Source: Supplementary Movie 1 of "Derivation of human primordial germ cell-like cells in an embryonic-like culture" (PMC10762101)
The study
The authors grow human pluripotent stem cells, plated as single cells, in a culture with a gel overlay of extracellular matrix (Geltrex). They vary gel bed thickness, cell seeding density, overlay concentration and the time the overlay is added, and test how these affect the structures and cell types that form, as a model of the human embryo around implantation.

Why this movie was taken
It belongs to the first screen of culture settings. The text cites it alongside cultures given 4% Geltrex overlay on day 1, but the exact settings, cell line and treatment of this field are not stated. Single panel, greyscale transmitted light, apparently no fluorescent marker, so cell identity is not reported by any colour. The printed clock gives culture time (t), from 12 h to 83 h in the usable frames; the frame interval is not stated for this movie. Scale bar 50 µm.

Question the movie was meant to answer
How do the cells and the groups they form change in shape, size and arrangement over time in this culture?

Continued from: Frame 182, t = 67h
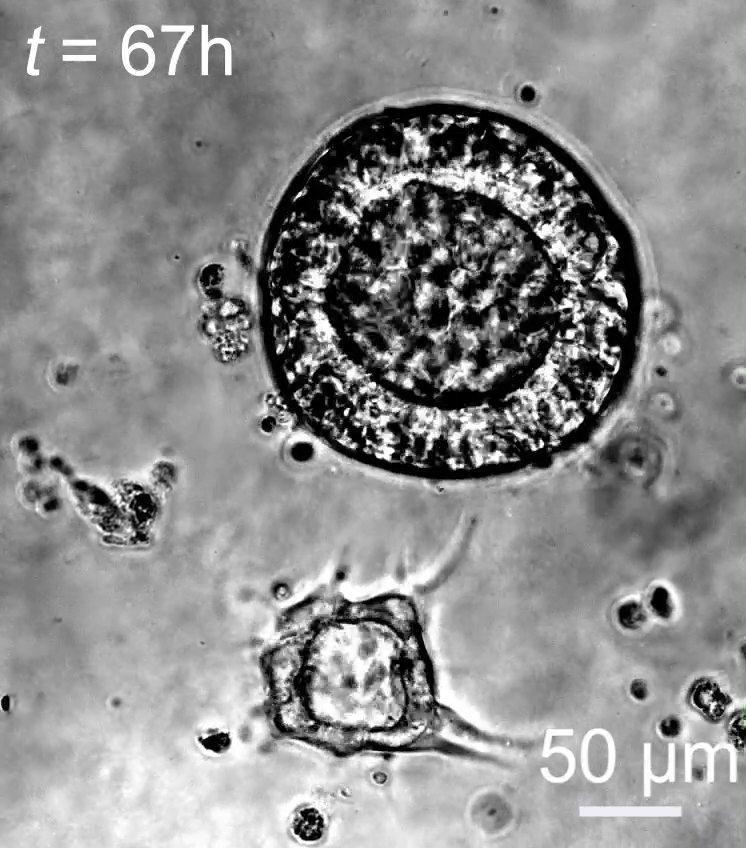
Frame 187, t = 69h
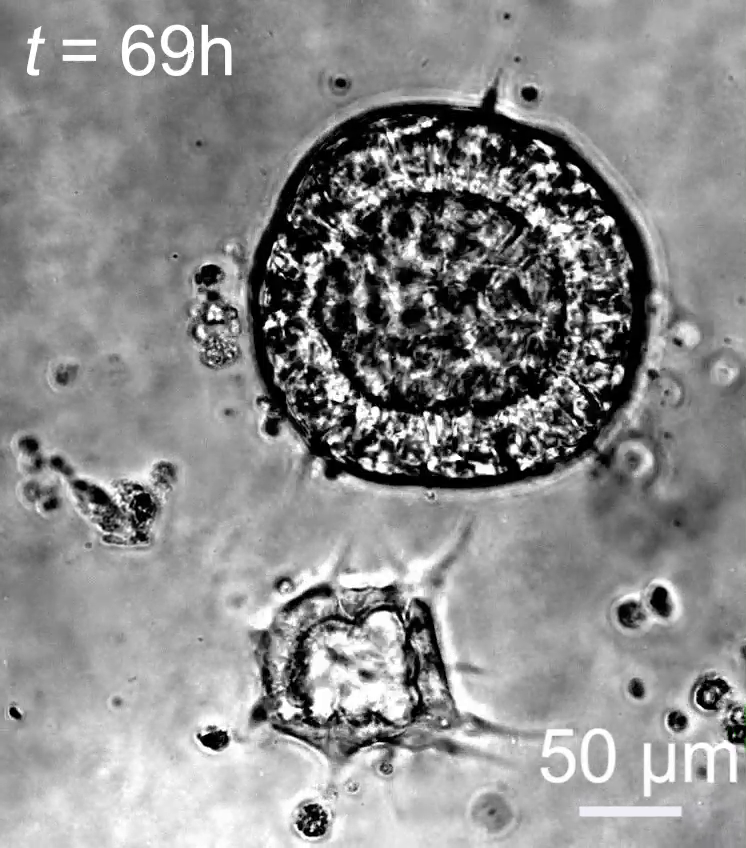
The main cyst is growing sideways without thinning, so its wall is probably adding cells or cell volume as its cavity takes in fluid. It widens from about 187 to 197 µm but gains only a few micrometres in height. The cavity broadens from about 117 to 125 µm and stays about 110 µm high, inside a wall still 30-45 µm thick. Debris beside the left flank moves about 5 µm outward while distant debris stays put, again favouring real expansion. A new upper process appears by 68 h and persists at roughly 15 µm, so basal cells can still grip or probe the surrounding matrix.

The small cluster spreads under traction rather than rounding up. Its right edge straightens further toward the lower-right anchor, its lower margin is drawn to a point, and fine processes project from several sides. Its cavity persists but alternates between smooth and lobed as wall cells bulge inward, so the smooth border I noted was not yet stable. Traction, apical contraction or mitotic rounding could explain the bulges, but no division is resolved.

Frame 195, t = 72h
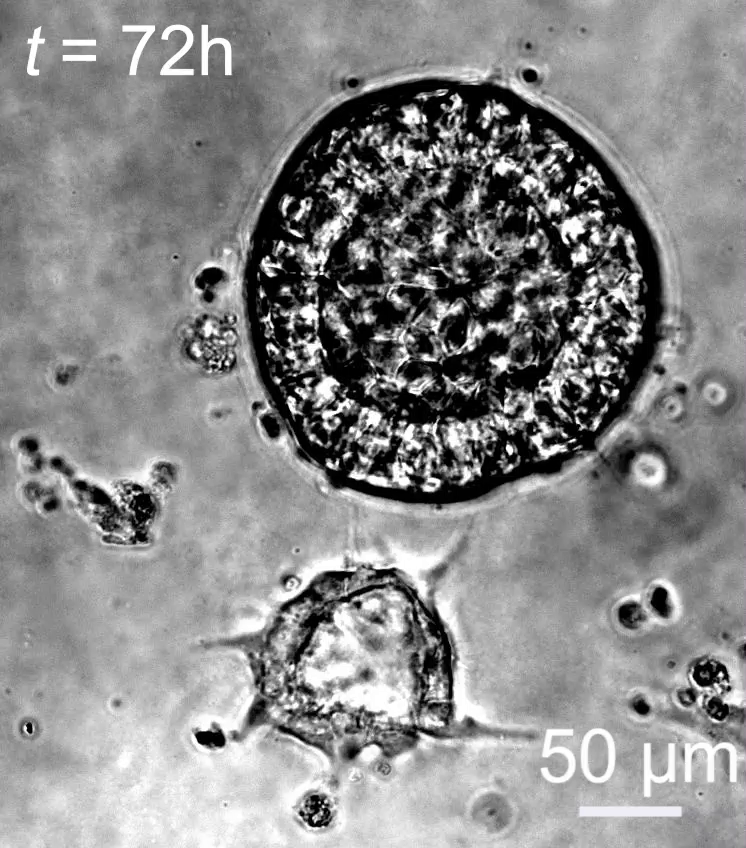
The small cluster now rounds up around its cavity, reversing the spreading I described at 69 h. Its straight right edge bows outward and its square upper corners soften into a dome by 70 h, while the cavity deepens from roughly 55 to 70 µm. Fluid pressure and shared cortical tension are probably overcoming traction along its upper side. Cells bulge in from the left around 70-71 h but the cavity reopens by 72 h. A new left process about 25 µm long and the surviving lower-right anchor show that matrix pulling continues below. Fine strands span the narrowing gap to the cyst, though contact is unproven.

The main cyst becomes almost circular, from about 197 by 190 to 205 by 208 µm, and loses its upper process by 70 h. Its cavity gains little, so added cells or taller wall cells probably explain most of the growth, although its upper inner border blurs. Polygonal outlines now crossing the interior suggest epithelium seen face-on above or below focus; cells inside the cavity remain possible.

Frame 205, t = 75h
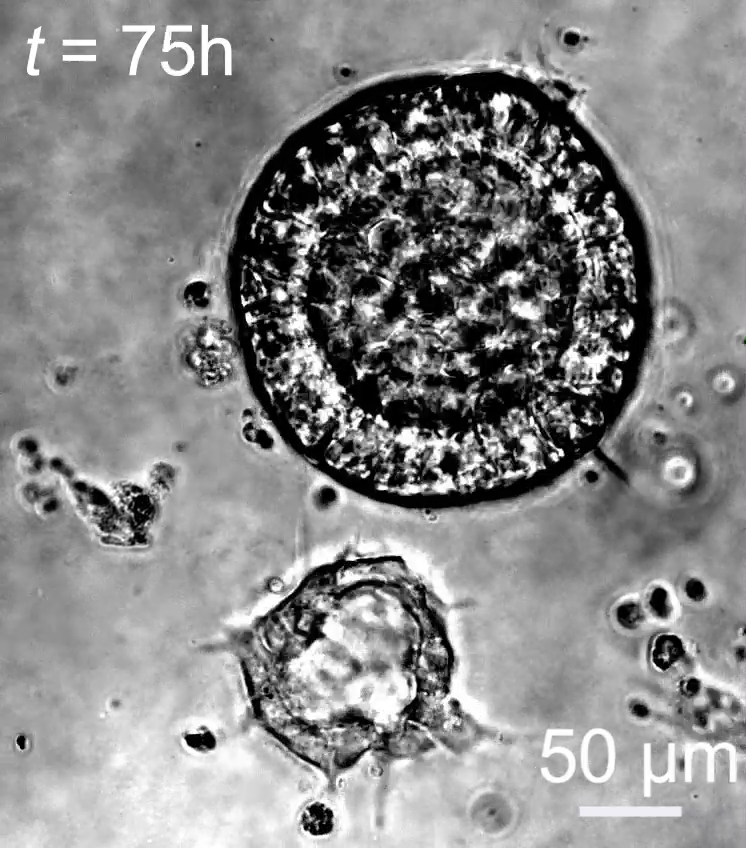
The main cyst is still growing as a thick epithelial shell, but slowly: it goes from about 205 by 208 to 207 by 213 µm. Its inner border is clearest around the lower half and encloses roughly 130 µm, within a wall still about 40 µm thick. Modest fluid entry with added cell material therefore fits better than stretching. Debris at its left flank shifts outward as that margin advances, but the right margin retreats slightly, so the cyst also moves bodily.

Its basal surface remains active. A straight lower-right process about 20 µm long is clear by 74 h and persists, while a spike at the upper right at 73 h thickens and then becomes a refractile fringe by 75 h. Probing that ends in blebbing or shedding is possible, but trapped debris could look similar.

The small cluster loses its long upper-right process and most of its lower-right anchor, while fine downward processes remain. Its cavity becomes irregular near 74 h, then partly smooths again by 75 h, so wall cells are still rearranging around a probable lumen without enlarging it clearly.

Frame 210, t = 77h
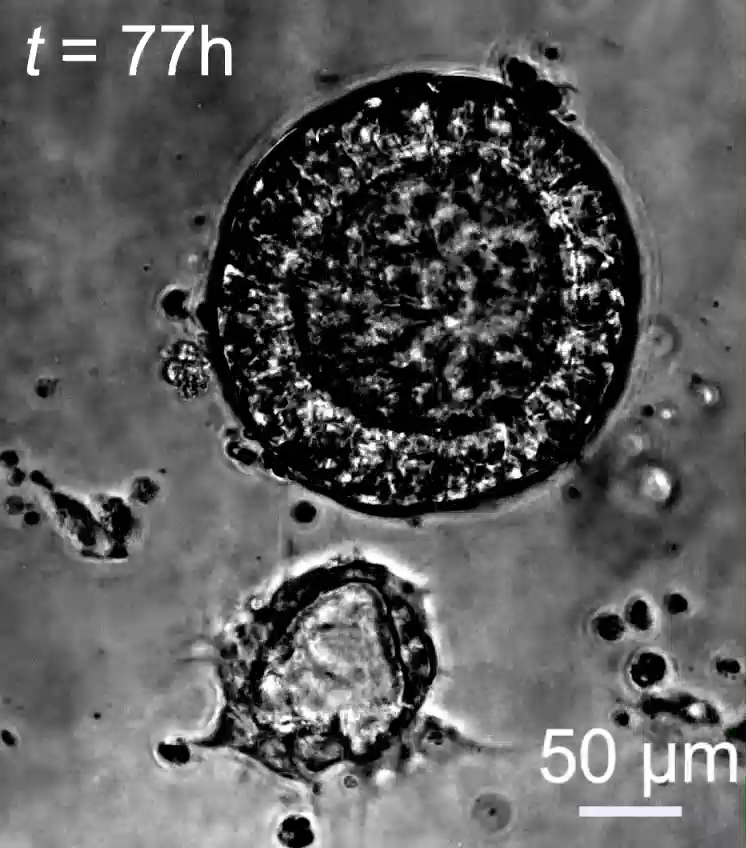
The small cluster's probable lumen first folds inward, then reopens, so its thin epithelium is still rearranging. Cells on its upper-left side bulge into the cavity during 76 h. By 77 h that side has opened into a smoother space roughly 70-75 by 80-85 µm, bounded by a sharper wall. Fluid pressure reopening a contracting or crowded epithelium would explain this, but lighting and framing jump at 77 h, so a focus change could sharpen the border. The cluster also shifts its pulling points: fine downward processes disappear, a lower-left corner sharpens into a spike reaching a dark body, and a thin lower-right process about 40 µm long shows that traction there was not ending, as I implied.

The main cyst reaches about 213 by 218 µm, with its cavity and 40 µm wall nearly unchanged, so growth remains slow. Its lower-right process lengthens briefly around 76 h, then is no longer visible. The upper-right fringe becomes a cluster of dark, rounded bodies, favouring blebbing or shedding of dying cells, though trapped debris remains possible.

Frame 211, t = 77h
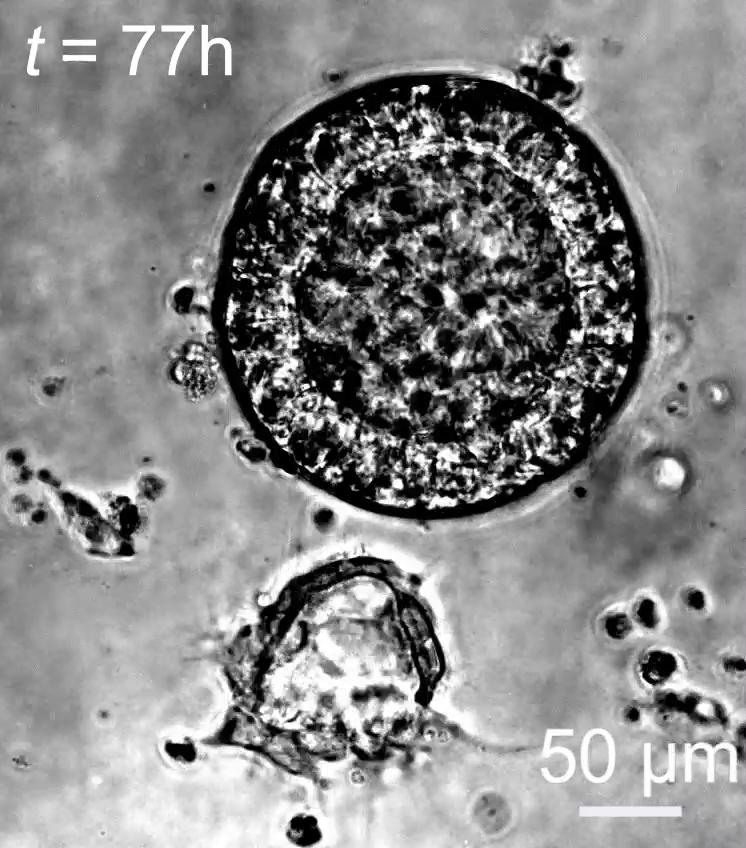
The small cluster holds its probable lumen under an arched, thin epithelium. Within the same clock hour its floor becomes hard to follow at the lower right, where granular outlines fill the space, but part of the floor is still visible and the cluster neither shrinks nor collapses. Brightness and sharpness also change across the field, so a focal change is likelier than a breach. The arch, roughly 10-18 µm thick, now resolves into cells elongated along it, unlike the tall radial cells of the main cyst. The movie's own title, which names columnar and squamous cysts, fits this pair. In a related culture, flattened squamous cells express the amniotic ectoderm markers TFAP2A and GATA3 (PMC5547056), but no marker reports fate here, and tension alone can flatten cells. Both lower anchors persist, so traction continues.

The main cyst keeps its size, at about 212 by 217 µm, and its thick wall. Its interior now shows finer, partly radial outlines, again suggesting epithelium above or below the cavity. The dark bodies at its upper right separate into a looser cluster, favouring shed cells or debris.

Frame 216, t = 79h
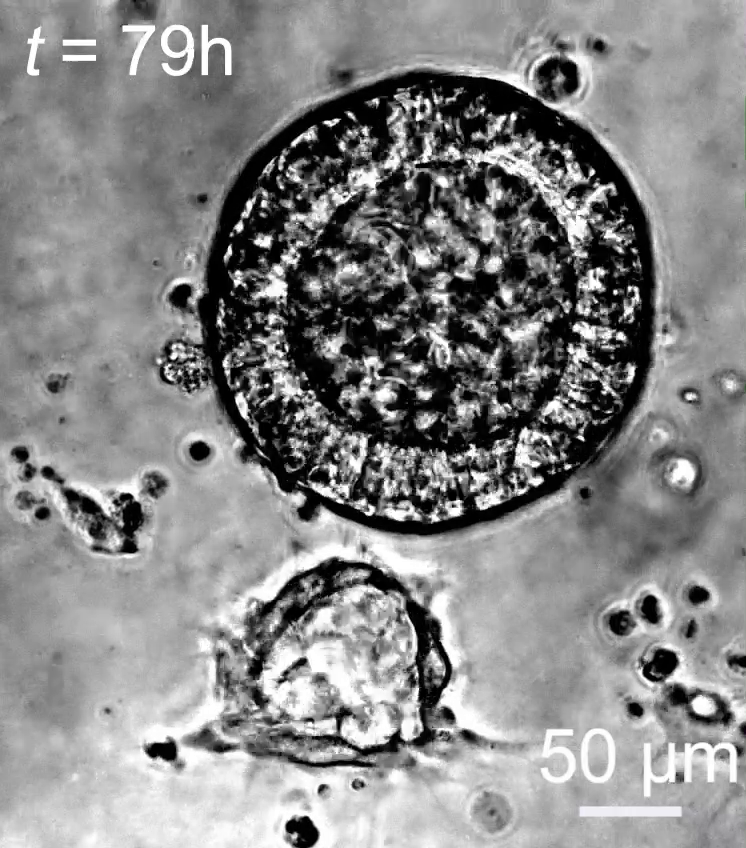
The small cluster flattens its base while keeping its dome. The floor under the cavity is a continuous curved layer by 78 h, so its wall has not been breached, and by 79 h it has become a spindly sheet stretched between the two side anchors, beneath a cavity still about 80 µm across. Cells there are probably pulling sideways on matrix while the arch stays domed under fluid pressure and cortical tension. The left anchor lengthens as the dark body at its tip moves outward.

The main cyst grows to about 219 by 226 µm, and debris on its left flank shifts outward. Its cavity, near 138 µm, gains little, and its radially aligned wall stays about 40 µm thick, so added cell material again explains most growth. A dark body separates from its lower-left flank by 78 h, consistent with basal shedding or displaced debris. The upper-right bodies gather into one rounded profile about 23 µm wide, so they are not simply dispersing; aggregation is likely, though a surviving cell is possible.

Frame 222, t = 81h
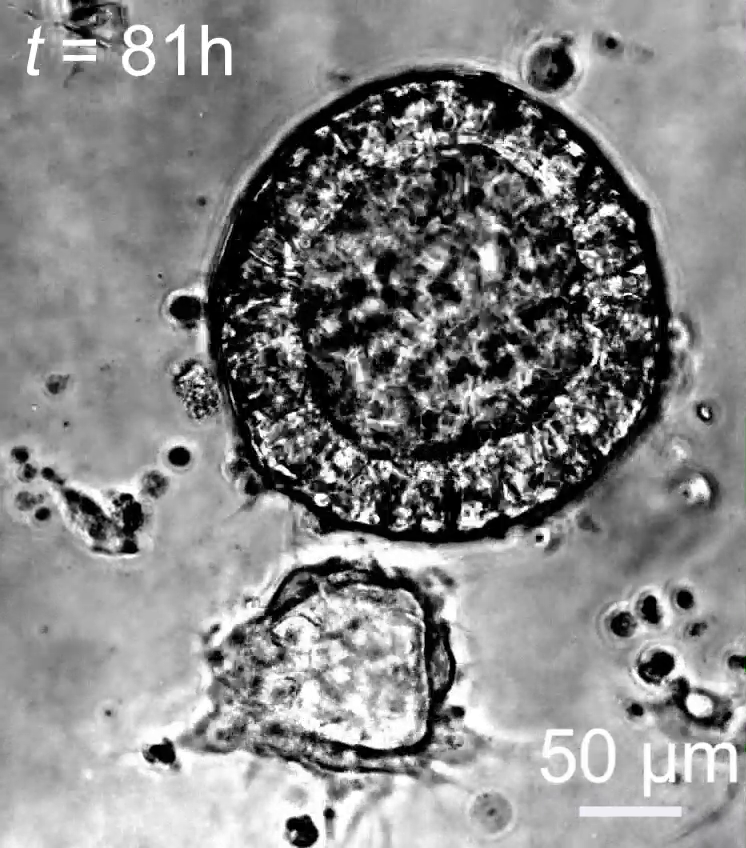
The main cyst keeps growing mainly by adding wall rather than by inflating. It reaches about 226 by 233 µm, mostly by its right and lower margins moving outward, while its cavity stays near 140 µm without a clear gain. The wall remains radially aligned and about 40-45 µm thick, so cell division or taller cells are the likelier source of this step, though focus makes the inner border uncertain. The rounded body at the upper right stays intact as it moves outward with the surface, and a small refractile bleb appears at the right edge, fitting continued minor shedding.

The small cluster becomes lopsided. Rounded cells crowd inward from its left wall around 80 h, then settle into a broad, grainy flank still attached to matrix, while the right wall stays thin around a smoother, squarer cavity. Cell rearrangement or crowding could explain this; no division is resolved. New fine processes reach below it, so traction persists. Its roof flattens opposite the advancing cyst, perhaps because matrix is compressed between them.

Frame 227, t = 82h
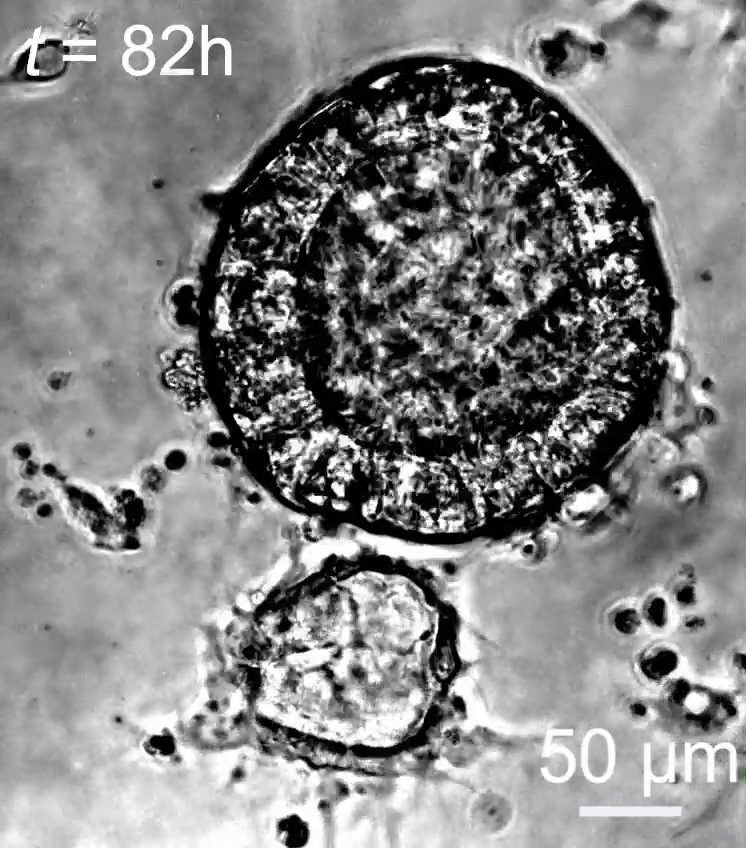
The small cluster re-establishes an epithelial wall on its crowded left side and rounds up around its probable lumen. Between 81 and 82 h, a dark, continuous border replaces the broad, grainy flank, and the cavity widens from about 65 to 85 µm. Flank cells probably rejoined the wall or moved outside it as fluid pressure and cortical tension rounded the interior, though focus may contribute. Cells then darken and bulge at the upper left, and ridges cross the cavity by 82 h; a wall fold or epithelium seen face-on could explain them. Spread cell material and side anchors persist outside.

The main cyst reaches about 232 by 238 µm, mainly upward and leftward, without clear cavity gain inside a 40-50 µm wall, so added cell material again fits best. A spike forms at its upper left during 82 h. New bodies gather along both lower flanks; some are refractile, but others are angular and attached at the lower right, so shedding, blebbing and cells starting to emerge are all possible. The upper-right body loses its smooth outline, favouring dying cells or an aggregate.

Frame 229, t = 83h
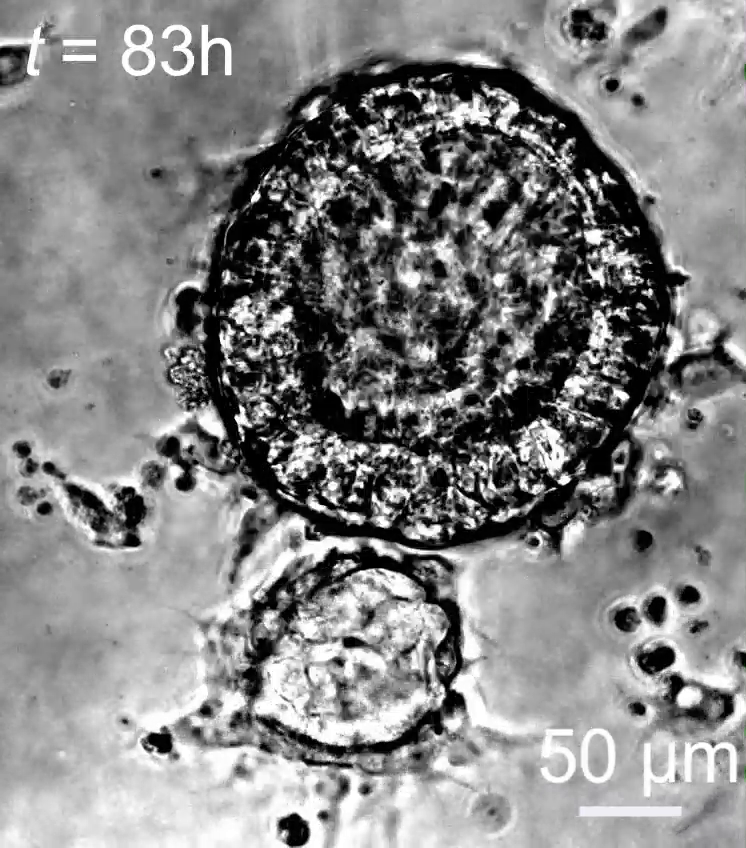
Cells now appear to be leaving the main cyst, while its epithelium stays intact and its size holds. Within the hour an angular, elongated cell body at least 35-40 µm long emerges from the right flank and reaches into the matrix, and a spindle-shaped fringe forms along the lower right. At the upper left a spike becomes a broader process and then a fine strand outside a scalloped border. Outlined bodies that lengthen while attached fit living, spreading cells better than debris, although some small dark bodies may still be dying cells. In a related culture, cells leave columnar epithelium by what looks like an epithelial-to-mesenchymal transition (PMC5547056); no marker tests that here. The rim stays close to 235 µm across apart from these outgrowths. The wall stays thick, but its inner border looks doubled, probably from focus, so no collapse or invagination is shown.

The small cluster's left wall loosens again into several rounded cells, so its re-formed border was short-lived. The ridge across its probable lumen persists and bends into an arch, favouring a wall fold or overlapping epithelium over transient blur, while both side anchors hold.

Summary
Human pluripotent stem cells join, contract and polarise into hollow epithelia here, probably through cadherin adhesion, actomyosin tension and matrix contact. At 12 h, about fifteen loosely joined cells send long processes across the gel. They form a tensile sheet by 21 h and, after a sharp contraction at 22-24 h, a compact island by 30 h. In a closely related protocol, ROCK inhibitor is withdrawn and 4% Geltrex added at 24 h (PMC5547056), which could contribute; neither is documented for this field. A cell chain below divides, breaks and rejoins, then its upper cells join the group while its lowest cells separate as a small cluster by 44 h.

The main group looks radially arranged from 41 h and has a nearly complete inner boundary by 53 h. It loses its strong corners by 62 h and reaches about 235 µm by 82 h. Its wall stays 30-50 µm thick, so added cells or cell volume probably accompany fluid entry. The small cluster starts a probable lumen at almost the same time, about 46 h, which grows from about 20 µm to 35 µm by 55 h and becomes one smooth 50 µm space around 66 h, inside a thinner, unstable wall still pulling on matrix. At 83 h the main cyst holds its size while cells appear to emerge from its flanks.

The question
The movie answers this clearly for outer shape, size and arrangement, but only partly for internal structure. A loose, spread group (12 h) becomes a compact, anchored island (35 h), then a round, thick-walled cyst (65 h) that grows to over 210 µm (77 h) and gains ragged flanks (83 h). Cells first lie irregularly, then align radially around a central space. The small cluster, once the end of the chain (35 h), becomes a separate, thin-walled, probably hollow structure (77 h) that lies close against the cyst by 83 h. This matches the movie's title, columnar and squamous cysts; the authors' legend calls them epiblast-like and amniotic ectoderm-like. One focal plane cannot prove empty cavities, and no marker here identifies cell types or isolates the effect of overlay, gel or density.

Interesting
First, neighbours once joined in a chain build different walls: tall radial cells in the cyst, a thin arch with elongated cells in the cluster (77 h). Group size is a good candidate, because in a related culture the densest plating gave only columnar cysts and the sparsest only squamous ones (PMC5547056). I am confident of the shape difference, not of its cause. Staining for SOX2, TFAP2A and GATA3, with controlled starting group size, would test it.

Second, tension in the chain may set how many structures form: a link breaks and heals by 33 h, but a later one parts by 44 h. The separation is clear; its mechanical cause is probable. Laser cutting and graded myosin inhibition, with E-cadherin imaging, would test it.

Third, elongated, angular cells extend from the cyst's flanks at 83 h although its diameter holds. They look like living cells leaving the columnar wall, as in the streak-like emigration described in a related model (PMC5547056); my confidence is moderate, because only the last frames show them. Longer three-dimensional imaging with nuclear and death reporters, then laminin, TBXT and SOX17 staining, would separate emigration from shedding.

